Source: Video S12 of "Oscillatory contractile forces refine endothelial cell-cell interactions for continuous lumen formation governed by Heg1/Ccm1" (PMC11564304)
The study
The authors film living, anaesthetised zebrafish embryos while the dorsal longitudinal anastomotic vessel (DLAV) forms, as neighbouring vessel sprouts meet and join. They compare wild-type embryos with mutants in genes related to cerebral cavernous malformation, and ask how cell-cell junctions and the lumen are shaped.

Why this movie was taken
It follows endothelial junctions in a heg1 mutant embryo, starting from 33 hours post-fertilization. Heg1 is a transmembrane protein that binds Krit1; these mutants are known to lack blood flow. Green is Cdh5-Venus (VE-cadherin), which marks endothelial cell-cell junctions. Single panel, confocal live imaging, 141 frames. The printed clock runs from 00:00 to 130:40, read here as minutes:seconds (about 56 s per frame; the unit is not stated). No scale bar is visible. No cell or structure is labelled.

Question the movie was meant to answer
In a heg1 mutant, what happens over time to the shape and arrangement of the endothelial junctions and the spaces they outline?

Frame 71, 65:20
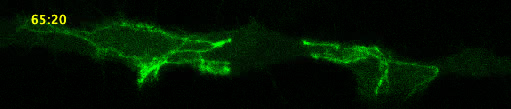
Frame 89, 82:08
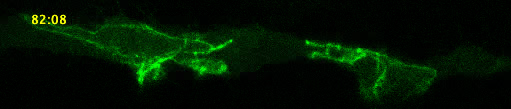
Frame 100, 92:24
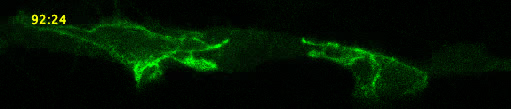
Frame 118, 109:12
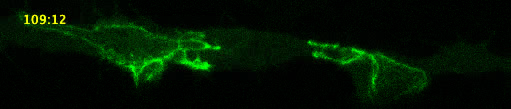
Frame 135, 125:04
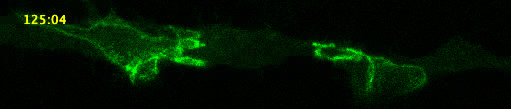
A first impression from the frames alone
Staggered contacts retract in turn and finish level, as one upright seam. Seen: the patch withdraws first and trails the fork's tip at 92:24. The fork then retracts until both end at nearly the same level by about 123:12-126:56. By 115:44-125:04 the link, fork border and dorsal strand line up across the vessel, and the front stays blunt at 130:40. The notes treat fork and patch as separate contacts. Inference: they may be dorsal and ventral edges of one junctional front against the faint cell, which changes from a long oblique overlap to a short end-to-end seam. In wild type, junction rings lengthen along the vessel as cells slide over each other, so this would be that rearrangement run backwards, not just failed elongation.

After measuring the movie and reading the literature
Cell contacts pull back and clump, without sealing
In one filmed zebrafish embryo lacking heg1, the contacts on both sides of one faint stretch of vessel pulled apart until the bare gap had doubled, and the loops on one side clumped and ended level like the teeth of a comb, not as one clean upright seam.

First, what could not be tested. The movie is one channel, flattened, with no cell labels. Whether the three ends border one cell, whether two cells lose overlap, and whether loss of heg1 is the cause all remain open.

Cells joining to make this vessel normally slide over one another, lengthening their shared junctions. The first reader proposed the reverse here, ending in a short upright seam.

The retraction is real in the one front filmed. The lower patch withdraws, the fork lags about 12 pixels, then catches up, and from frame 131 they end within two pixels. Two references, a landmark on the same network and registration of its body, both give 37-42 pixels of withdrawal. The contact across the faint stretch also moves away, and the bare gap grows from 48 to 108 pixels, about 16 to 36 micrometres. Much of this came before frame 71, and the tips had been level once already.

The seam is only half there. An upright line forms near x=180, but fork, patch and dorsal strand project 20-25 pixels past it and hold over half the bright signal. The dorsal strand never retracts, so two of three structures do. The end shape is a comb. The fork fills from open outline to dense patch and the link slides beneath its rear border. I read this as pocket collapse with withdrawal of the contact zone; that is inference.

Most comparisons go against generality. The level, staggered retraction appears in none of five other movies. By the same gap measure, two krit1 movies and the wild type narrow, and a 40-minute heg1 movie shows no steady change. One other heg1 embryo, Fig. 2G, does show a widening gap and a notched, pronged front, but the prongs are there from the start and its left front hardly moves. Gap widening is thus seen in two of three heg1 recordings, too few to assign to the genotype.

The paper shows this movie as Fig. 6C, with arrowheads on these structures, and reports collapse into dense patches or lines. Figs 2, 3, 4, 6 and 7 were viewed; I found no measure of withdrawal or gap. Contacts shrinking as cells move apart is known from vessel pruning, described as fusion in reverse (also). What is left as new is modest: a measured pruning-like loss of contact extent during anastomosis, in one movie.

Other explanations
1. First reader's: an oblique overlap between two cells shortens into an end-to-end seam, rearrangement in reverse (about 20% in full). For: axial withdrawal of both contacts beside the faint stretch, connected link. Against: 20-25 px prongs remain beyond the line; the dorsal strand stays put; notch haze (~39) lies between faint cell (28) and network (58), so it does not show which cell fills the notch. Untested: whether all three ends border one cell. 
2. Cell-body retraction or spreading of the faint cell, with junctions carried passively (about 15%). For: both contacts move apart. Against: spike-to-band span nearly constant. Not separable without cell labels. 
3. Depth coincidence: fork, link and dorsal strand at different z merely align in projection (about 5% as the whole account). For: Fig. 3G shows loops of one krit1 contact at different z. Against: link and fork border stay joined while moving. 
4. Drift, bleaching, embryo stretch: rejected (<2%) by checks.

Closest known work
Nearest for the data: PMC11564304 (opened): same movie, collapse reported; withdrawal, its order and the gap are left. 
Nearest for the process: PMC4401649 Lenard 2015 (opened passages): zebrafish pruning as fusion in reverse; cells move apart, contact surface shrinks, an ajunctional segment forms. Same direction; differs in vessel (SIV), genotype and in resolving the contacts fully. 
PMC4401640 Franco 2015 (opened passages): regression as anastomosis in reverse, mouse retina. 
PMC6119192 Paatero 2018 (opened passages): the forward process, DLAV junction elongation. 
PMC8380458 Lee 2021 (opened passages): junction detachment and inhibited rearrangement on heg1/ccm1 loss, collapsed rings in rasip1 mutants. 
PMC11550478 (opened passages): Heg1/Krit1 recruit Rasip1; partial ring collapse in rasip1 mutants. 
PMC3795766 Kochhan 2013 (abstract only). 
Left as new: a measured loss of axial contact extent during DLAV anastomosis, in one heg1 movie.

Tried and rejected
Drift and embryo stretch (two independent references; tips still withdraw). Threshold and bleaching (absolute and per-frame normalised thresholds agree for S12). Notch haze as a test of which cell fills it: undecided. Fork-loop length by a rear-border tracker in a check: failed, it jumped onto the bright tip (6 px at frame 141 against about 20 px in the image), not used. First krit1 S8 gap run in a check was cut off by its window (54-74 px late); rerun in a check with the full window. heg1 S7 gap is threshold-sensitive and only supports 'no steady change'. Wild-type S6 ring length is threshold-sensitive as signal fades. Early dorsal-strand ends at frames 81 and 96 jump because the fork enters the band.

